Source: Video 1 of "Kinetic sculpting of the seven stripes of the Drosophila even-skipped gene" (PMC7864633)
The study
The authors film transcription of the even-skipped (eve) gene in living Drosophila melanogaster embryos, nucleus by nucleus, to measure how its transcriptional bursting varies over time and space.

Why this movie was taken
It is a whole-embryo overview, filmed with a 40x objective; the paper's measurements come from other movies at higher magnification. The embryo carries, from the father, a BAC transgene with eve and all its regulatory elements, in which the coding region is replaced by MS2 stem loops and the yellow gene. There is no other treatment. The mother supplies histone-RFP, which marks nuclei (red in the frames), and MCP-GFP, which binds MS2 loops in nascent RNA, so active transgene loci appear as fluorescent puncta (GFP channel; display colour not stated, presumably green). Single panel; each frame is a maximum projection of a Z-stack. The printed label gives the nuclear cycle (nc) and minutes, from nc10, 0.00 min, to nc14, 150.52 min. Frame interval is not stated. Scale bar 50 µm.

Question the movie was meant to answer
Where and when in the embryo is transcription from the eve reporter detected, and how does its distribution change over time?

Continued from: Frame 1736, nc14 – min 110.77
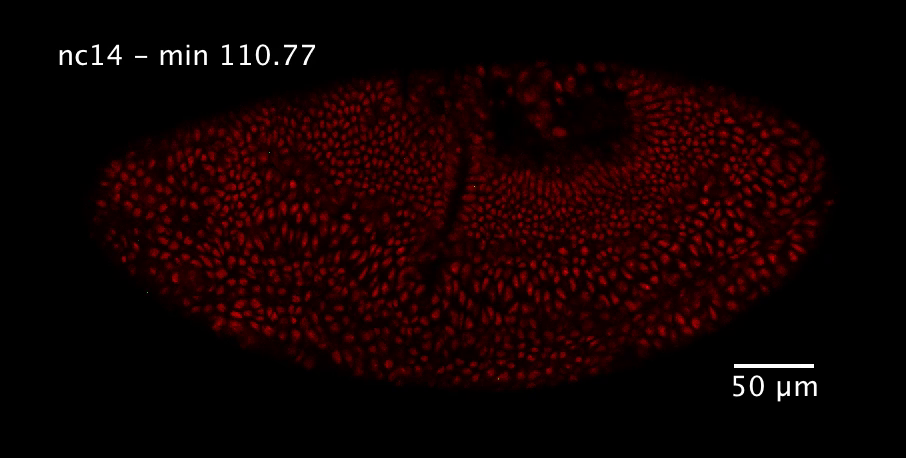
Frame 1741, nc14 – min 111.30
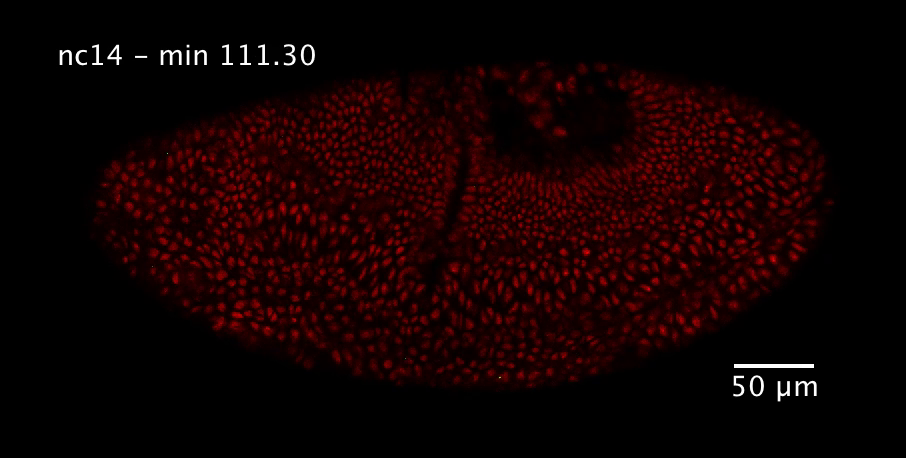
The embryo holds the same tissue arrangement across this half minute, as expected if the tissue around the dorsal hollow reshapes over minutes. The hollow keeps its outline, the few large nuclei within it stay in place, and the elongated nuclei around its ventral and posterior rim still point toward it. That steady alignment fits a bending or stretched epithelial sheet, but cannot settle whether the hollow is thin amnioserosa or the midgut pocket. The anterior cleft also persists.

In the posterior flank, one compact, elongated nucleus inside a dim patch and another along the edge of the small-nucleus sheet show slightly stronger histone-RFP. Chromatin condensing for a local cycle-14 division is possible, but one step this small could be focus or flicker.

The eve program remains off. The mid-ventral punctum persists nearly in place. The dot just behind the anterior cleft fades to about a third of its strength without moving, while other isolated dots do not recur at the same places. Such brief, scattered signals fit noise or sporadic firing rather than a sustained pattern.

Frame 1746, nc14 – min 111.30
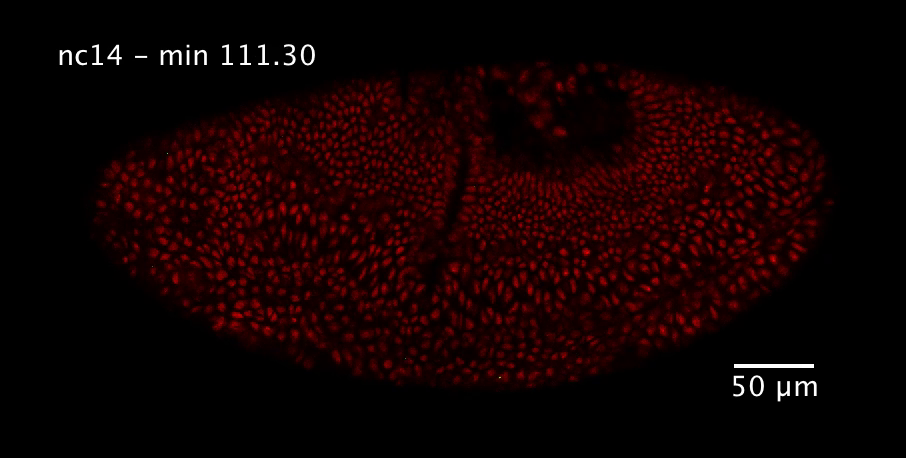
The embryo shows no change here because the clock still reads 111.30 min: this is the same time point, so the match says nothing about whether its tissues are moving or paused.

The still gives a clear view of the anterior cleft, where nuclei on both banks keep their long axes pointing into it. Since about 104 min that orientation has held, as expected of columnar cells in a stable, bent sheet, so the cleft is more likely a lasting dorsal fold than a transient gap.

Ventral to the cleft's lower end, a pair of thin, parallel histone-RFP bars resembles separating anaphase chromosomes. However, the bars already stood about 4–5 µm apart a minute earlier and have not separated further, and one has thinned more than its neighbour. That argues against an ongoing anaphase and fits two narrow neighbouring nuclei, or one partly leaving the imaged depth. The eve reporter still forms no stripe, only isolated dots.

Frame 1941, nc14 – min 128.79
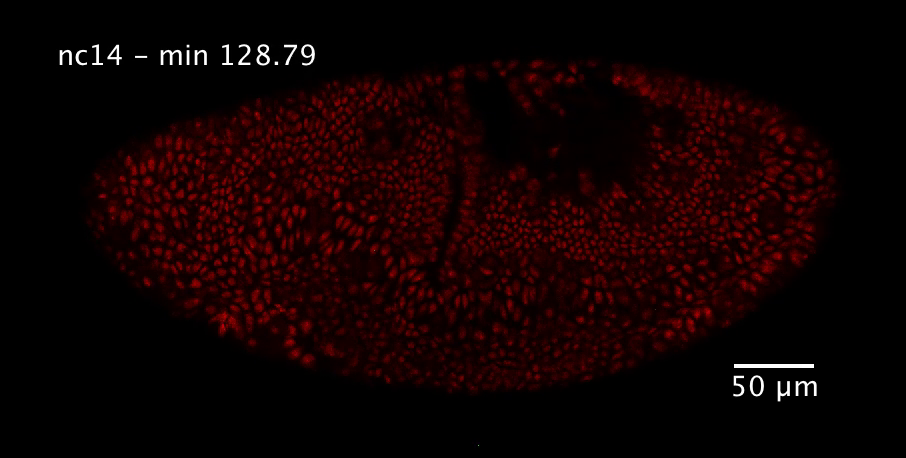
The embryo is probably expanding its flattening amnioserosa on the dorsal side. One sudden change near 111.8 min is not growth: the imaged depth shifts within half a minute, pushing the hollow's apparent margin outward by about 7 µm and muting the inward tilt of its rim nuclei. After that step the ventral margin retreats gradually by roughly another 13 µm, more than half of it by 120 min, and the posterior margin by less. That slow retreat fits a sheet spreading over minutes. From about 120 min, a few large, diffuse nuclei appear along the ventral rim and persist. In other work, amnioserosa cells become thin and broad, with large, sparse nuclei; other cells surfacing from depth remain possible.

Ventral trunk nuclei look smaller and dimmer by 123–129 min, but they do not become more numerous, so a changed imaged depth explains this better than further divisions. Nucleus-poor patches open beside the posterior rim and in the dorsal head, probably by local infolding or cells leaving the imaged depth. The anterior cleft persists and sharpens ventrally.

The eve program stays off: the mid-ventral punctum is gone by 117 min, and no stripe returns.

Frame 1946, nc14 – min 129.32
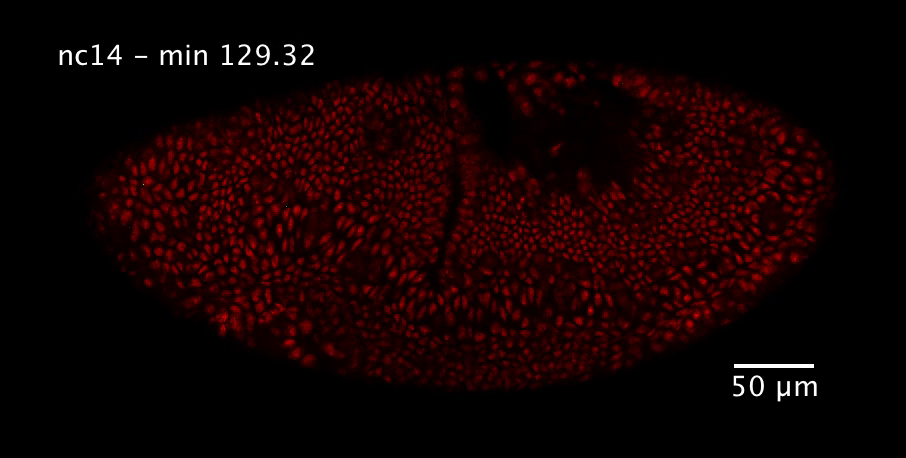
The embryo keeps the same tissue layout across this half minute: the dorsal hollow, its few large rim nuclei and the anterior cleft all hold their places, and one isolated nucleus inside the hollow stays put, so the presumed amnioserosa shows no measurable expansion on this timescale.

Along the hollow's posterior and ventral rim, more nuclei now look elongated and point inward, with faint streaks between them. So many nuclei would not reshape together in 30 s, and nuclei elsewhere also sharpen, so a small depth shift probably exposes rim cells that were already tilted. The epithelium there probably still bends or is stretched. The nearby nucleus-poor patches are still visible, though less empty, favoring cells lying at another depth over cell loss.

The eve program remains off: single dots vanish from the posterior ventral flank and appear in the head without recurring, consistent with noise.

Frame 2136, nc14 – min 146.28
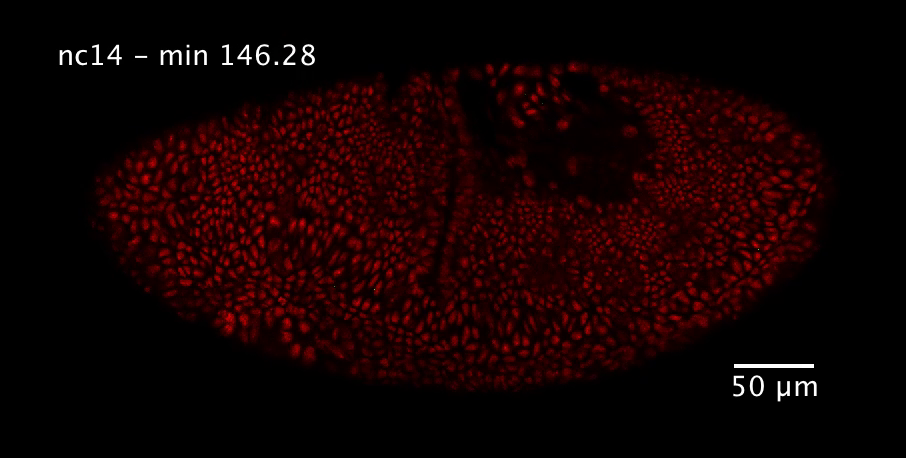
The embryo is probably widening its amnioserosa while the neighbouring germband ectoderm begins to subdivide. The hollow's ventral and posterior margins retreat by up to about 10 µm, mostly after 134 min, leaving large, sparse nuclei inside; one former ventral-rim nucleus now sits alone within it. The isolated nucleus seen earlier drifts about 15 µm dorsally and becomes broader. This fits a stretching, flattened epithelium better than a midgut pocket.

Along the hollow's posterior and ventral border, small nuclei gather into tight, rosette-like clusters, first posteriorly by about 138–140 min, then ventrally by 143–146 min. Their roughly 30–40 µm spacing suggests a segmental pattern, so they may be early tracheal placodes, whose cells constrict apically before invaginating in other work. Patterned divisions or dome-shaped tissue crossing the imaged depth could look similar.

The dim dorsal head patch refills with nuclei, favouring a depth change over cell loss, while the anterior cleft persists. The eve reporter forms no stripes, only isolated dots.

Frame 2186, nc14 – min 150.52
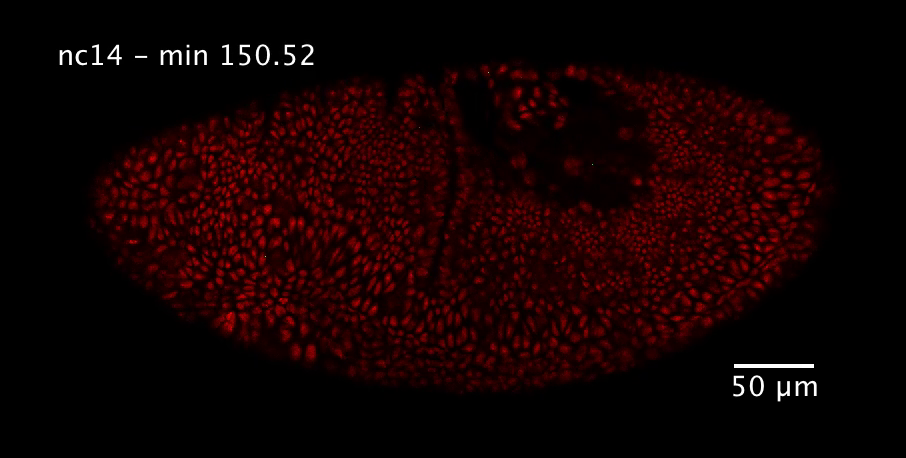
The embryo is slowly continuing to widen its presumed amnioserosa. The hollow's ventral and posterior margins retreat a few micrometres more, and one bright nucleus at the posterior rim stays nearly in place while the small ectodermal nuclei beside it recede, leaving it apart. A stretching flat epithelium, or ectoderm pulling away, would both look like this.

The rosette-like clusters persist throughout and shift slightly away from the hollow with its margin. Stable groups that travel with the tissue argue against focus flicker and fit early tracheal placodes, although no invagination pit is visible yet. A small notch on the dorsal head margin is clearer by about 148 min, possibly local infolding.

The eve program stays off. Most dots do not recur, including one in nucleus-free space, but one at the dorsal edge persists from about 148.4 min. As with earlier persistent dots, this cannot establish transcription. Overall, the reporter's patterned activity was confined to early nc14, ending well before this tissue remodelling.

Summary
The embryo reads maternal and gap-protein gradients through separate eve enhancers, turning permissive early activation into stripes. MCP-GFP puncta report nascent reporter RNA, so the pattern must be renewed continually. Puncta first appear early in nc10 (about 40, mostly anterior, by 2–2.65 min), spread in nc11, and nearly vanish around each mitosis before returning in nc12–13. In nc14, loci restart first in an anterior band (about 5 min) and spread through the trunk (9 min). Active loci peak near 15 min, fall by a third by 22 min as gaps open, then recover as seven stripes fill in by about 30 min, presumably under gap repressors. Stripe 5 comes last, in a region that fired, fell silent and fired again. Stripes narrow by 53 min; puncta keep falling, with about ten left at 77 min.

Meanwhile, nuclei withdraw along the presumed ventral side from 45 min, probably forming the ventral furrow. Active loci carried posteriorly after about 60 min suggest germband extension. Presumed dorsal folds open from 65 min. From about 70 min, ventral posterior nuclei shrink and multiply amid diffuse histone-RFP, so "nc14" then outlasts that cycle in regions that probably divide. A dorsal hollow with sparse, large nuclei, probably amnioserosa, widens until 150.52 min; completed germband extension confines this tissue to a narrow strip in other work (PMC11234378), so extension here may be incomplete.

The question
Reporter transcription is first detected in nc10, mostly in the presumed anterior half, then across much of the embryo in nc11–13, always between mitoses. In nc14 it goes from an anterior band (4.77 min), through broad trunk activity (9.01 min), to seven stripes (33.39–36.57 min). These thin, break up (53.00–68.37 min) and nearly disappear (77.38 min); no stripe returns by 150.52 min.

The movie answers this clearly for the stripe sequence, but only partly at the limits. Weak loci may be missed at this magnification, only one surface is imaged, tissue leaves the imaged depth, the depth itself shifts abruptly a few times (for example at 36.57 and 111.83 min), and some late isolated dots are noise. Puncta show transcription, not Eve protein.

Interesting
1. Anterior loci restart before trunk loci early in nc14, by roughly a minute. The anterior tip leaves mitosis first, but the active band and the trunk divide within about half a minute of each other, so mitotic timing explains only part of the lead. High Bicoid might shorten activator assembly. I am confident in the order, not the cause. Test: time each nucleus from anaphase to first punctum in embryos with altered bicoid dosage.

2. Stripes shut down unevenly: between 53 and 60 min stripes 1–4 each lose about half of their active loci, stripes 5–7 a quarter or less, yet one anterior trunk locus apparently fires until 79.50 min. Late enhancer activity may decay differently between stripes and cells. I am moderately sure, since depth hides loci. Test: light-sheet tracking with the late autoregulatory element deleted from the reporter, plus MS2 FISH.

3. Rosette-like nuclear clusters appear beside the hollow from about 138 min, 30–40 µm apart. They could be early tracheal placodes; confidence is low to moderate, because divisions or domed tissue could look similar. Test: image membrane and myosin markers with a trachealess reporter, and look for loss of clusters in trachealess mutants.

